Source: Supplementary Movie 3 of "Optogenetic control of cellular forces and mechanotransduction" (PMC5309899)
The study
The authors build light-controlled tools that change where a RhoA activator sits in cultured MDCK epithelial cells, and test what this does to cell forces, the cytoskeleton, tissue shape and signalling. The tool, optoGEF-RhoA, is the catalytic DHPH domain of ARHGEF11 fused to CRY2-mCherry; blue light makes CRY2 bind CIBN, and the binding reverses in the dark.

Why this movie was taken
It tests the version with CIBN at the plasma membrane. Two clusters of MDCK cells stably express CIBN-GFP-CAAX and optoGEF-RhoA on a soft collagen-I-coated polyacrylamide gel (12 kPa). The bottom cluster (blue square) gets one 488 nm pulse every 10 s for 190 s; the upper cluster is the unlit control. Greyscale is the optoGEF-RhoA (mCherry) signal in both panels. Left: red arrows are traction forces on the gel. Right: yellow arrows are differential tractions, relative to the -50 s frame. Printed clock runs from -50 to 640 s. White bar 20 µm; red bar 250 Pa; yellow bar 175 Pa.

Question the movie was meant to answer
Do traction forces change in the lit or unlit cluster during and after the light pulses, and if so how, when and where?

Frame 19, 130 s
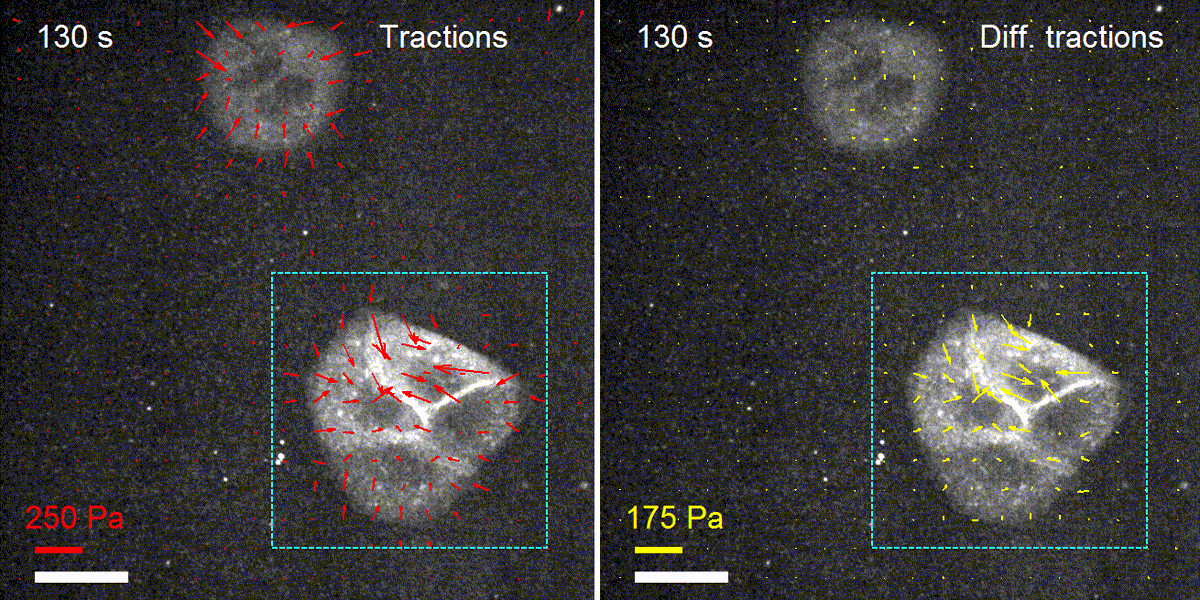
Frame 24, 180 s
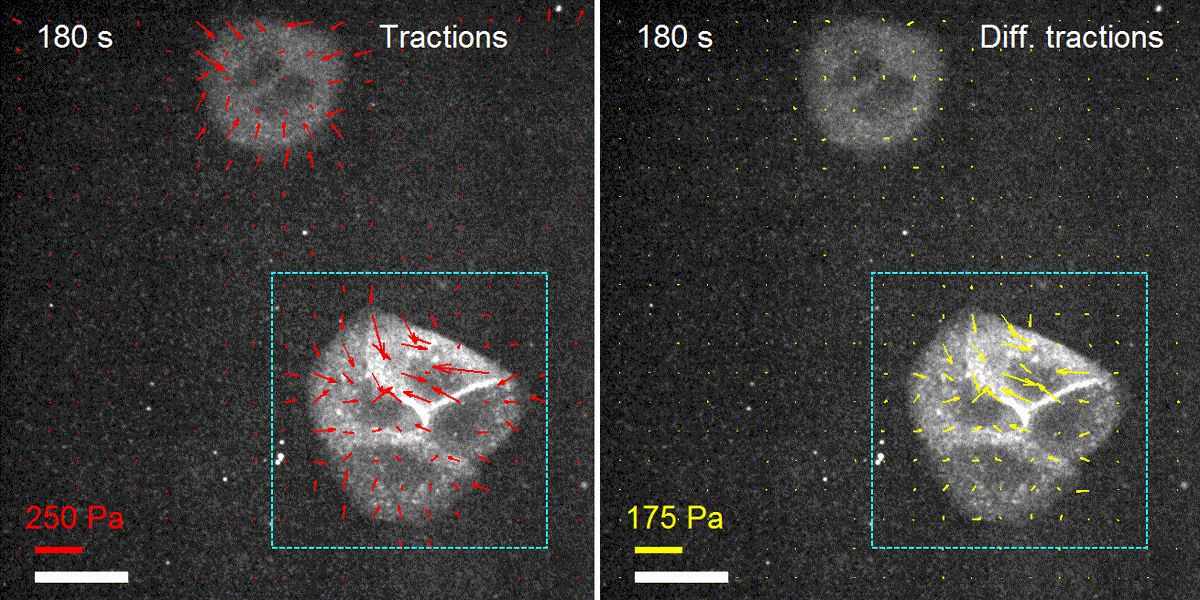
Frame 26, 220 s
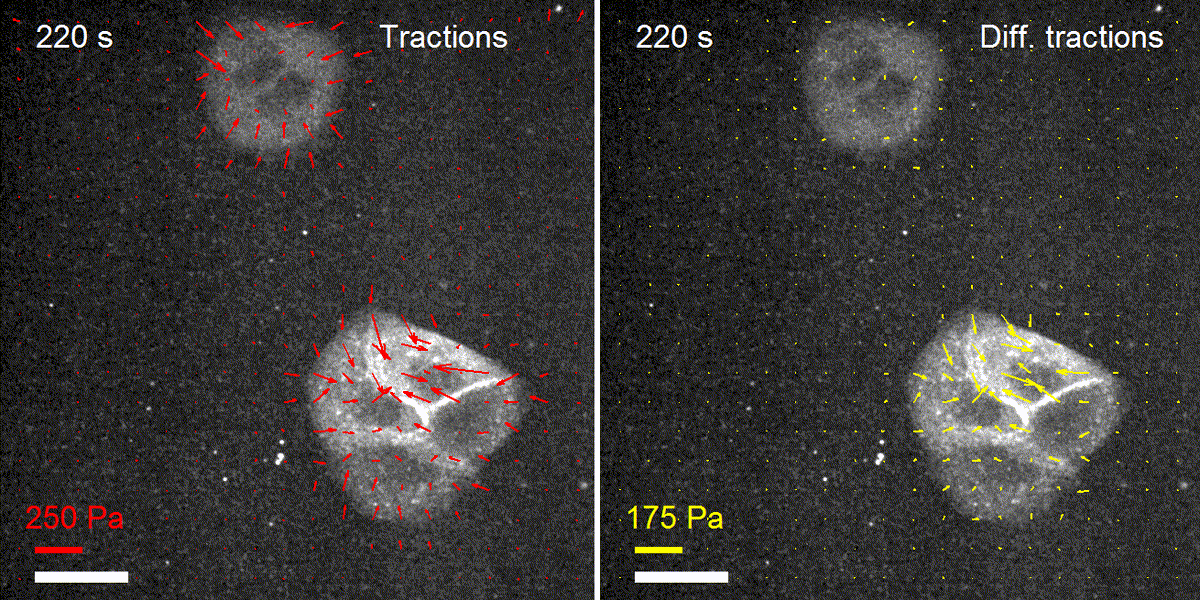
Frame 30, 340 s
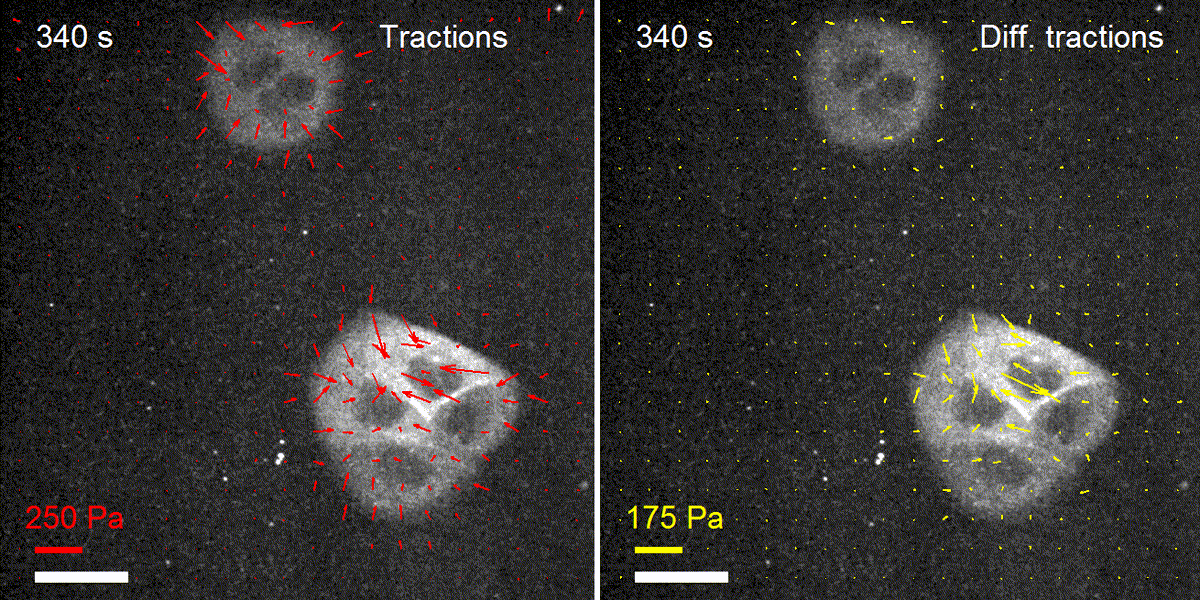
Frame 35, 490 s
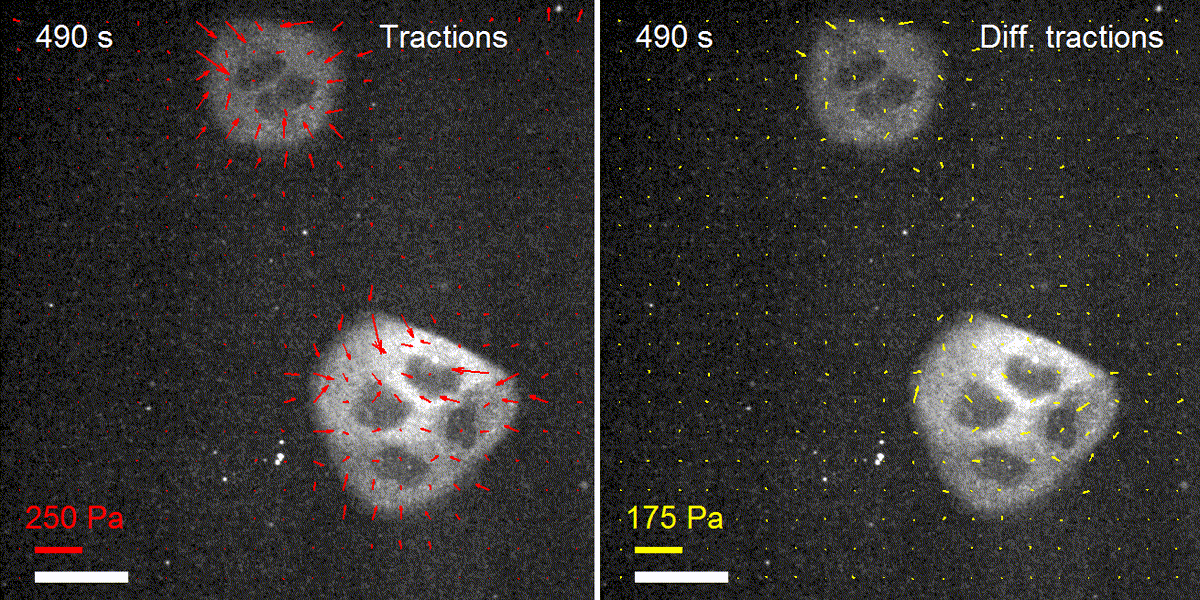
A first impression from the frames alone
An internal opposed traction pair strengthens and reorients while margin pulls weaken. Seen: between 220 and 340 s the pull under the nucleus pointing toward the right-hand contact lengthens, the pull beside that contact shrinks or turns, and the pull at the pointed end shortens. The internal pair is still prominent at 370 s and collapses by 430 s with the contact signal. Inference: load may move from the edge bundle to basal stress fibres ending near the junction, or residual contact-held GEF may sustain contractility there. This would be a change in where force sits, not only in how much there is.

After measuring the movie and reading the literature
Inner pull grows as edge pull fades
In the one light-treated cluster of kidney cells filmed, a few pulls under the brightest cell grew for about two minutes after the last light pulse while the pull at the cluster's pointed end began to fade, so the force pattern changed and did not simply shrink.

This rests on one lit cluster and one release. No other movie has tractions after membrane release, and no marker of actin or adhesion was imaged in this cell, so repeat and cause could not be tested.

A four-cell MDCK cluster was made to contract by recruiting a RhoA activator to its membrane for 190 s. The first reader saw an internal opposed pair of pulls strengthen after the last pulse while the margin weakened. I digitised the arrows in every frame.

The core is there. The pull under the nucleus rises from 131 to 194 Pa between 190 and 310 s, and two opposing pulls to its lower right rise from 110 to 145 and 77 to 109 Pa. The pointed-end pull is flat to 280 s, then drops to 91 and 69 Pa at 310 and 340 s. Internal to edge ratio is 0.8-1.1 during the rise and 2.1-3.3 from 310 to 370 s, so the pattern does not simply scale. No node of the unlit cluster changes by more than 13 Pa while the internal node changes by 49.

Much limits it. Of 12 strong nodes, 4 rise by more than 10%, 5 hold and 3 fall, and two of the falling ones are interior. The left margin does not weaken by 310 s. Rotation is only 6-15 degrees. The arrow beside the right contact does not shrink until 340 s. The internal pull stays near its maximum when the right-contact signal is near baseline, so it does not end with that signal. The gel movement involved is 10-20 nm, neighbouring nodes change with opposite sign, a node in the lower cell changes by 26 Pa for no clear reason, and late drift residuals are as large, though of a different pattern. The pair separation is below the tracking window.

I favour non-uniform release: three neighbouring pulls that built slowly in light continue to build while activator leaves, and decay after the pointed end. Stress fibres are only a candidate; in Movie 5, one other cell, core actin rises over edge actin and fades over minutes, already declining in light. Transfer from the edge is less likely, because the internal rise comes first.

Fig. 2b of the paper shows the internal pair during light; reversibility is reported as mean traction, and no post-light map was found. The nearest paper I opened, PMC5477492, reports return to baseline with fibre recoil; PMC9989885 makes a relaxation lag ordinary. What may be new is the internal overshoot in this cluster. It merits a repeat, not a claim.

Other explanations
1. PIV or inversion noise, about 15%. For: the change is only 10-20 nm of gel displacement (max 0.21 camera px); 0.1 px in one vector gives 22 Pa (half-space approximation, not the paper's finite-thickness method); neighbouring nodes change with opposite sign, and one lower-cell node changes without reason. Against: control noise is 4.1 Pa per component per step, equal to about 0.02 px in the model; A changes in order over five or more frames; residual r = 0.76 at 250 s and 0.81 at 340 s.
2. Displacement-dependent PIV bias, about 5%. Should give the same A/C ratio on rise and fall; it is 0.8-1.1 and 2.1-3.3.
3. Slow gel or focus drift, about 5% as the cause at 250-370 s. For: it is real (unlit mean |dT| 4.1 Pa at 190 s to 12.3 at 640 s) and late residuals are as large. Against: different pattern, no peak at 310 s.
4. GEF held at contacts sustains contraction, about 35%, overlapping the best explanation. For: contact signal is full at 250 s and half at 310 s. Against: A is near maximum at 340 s when the right contact is near baseline; a downstream Rho/myosin lag would repair this.
5. Load transfer from the edge, about 15%; timing is poor. For: force per unit acts over a shorter distance (10.05 to 9.1 um at 310 s), but that index was already 9.8 at 100 s and is lowered by growing drift.
6. Small movement of contact or adhesions across nodes, about 10%: ridge shift about 2 px, 0.4 um.

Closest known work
Nearest: PMC5477492 (passages opened): optogenetic RhoA with traction microscopy; traction rises, then strain energy returns to baseline after light, with elastic stress-fibre recoil and flow reversal. Left as new: internal tractions overshooting after light-off while one edge pull falls, in an epithelial cluster (n = 1).
PMC10511242 (passages opened): MDCK doublets return to baseline after light; locally lit singlets keep losing traction in the unlit half. Differs: analysed by cell halves, no internal overshoot in what I read.
PMC9989885 (passages opened): fast activation, slower and later relaxation depending on actin architecture. Makes a force lag after light ordinary. Differs: whole-cell stress, single fibroblasts, pulling direction assumed constant.
PMC5309899 (source, opened): internal pair during light in Fig. 2b; release pattern not discussed.
None was read in full, so absence is limited to the passages opened.

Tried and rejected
- Uniform scaling: rejected in this cluster.
- 'Interior up, margin down' as a general rule: rejected by the node count (4 of 12 up, 3 of 12 down, two of those interior).
- Collapse together with the contact signal: rejected for the right contact; left not measurable.
- Drift as cause at 250-370 s: disfavoured by pattern, not by size.
- Single bad PIV vector: the displacement change covers several nodes, but its largest value is at (371,403), not at A.
- First arrow-fitting code too slow, replaced. Some red fits fail (C at 130 s; H and I at several times), so yellow was used.
- Whole-cluster segmentation unstable, not used.
- Searches for a published equivalent found none.

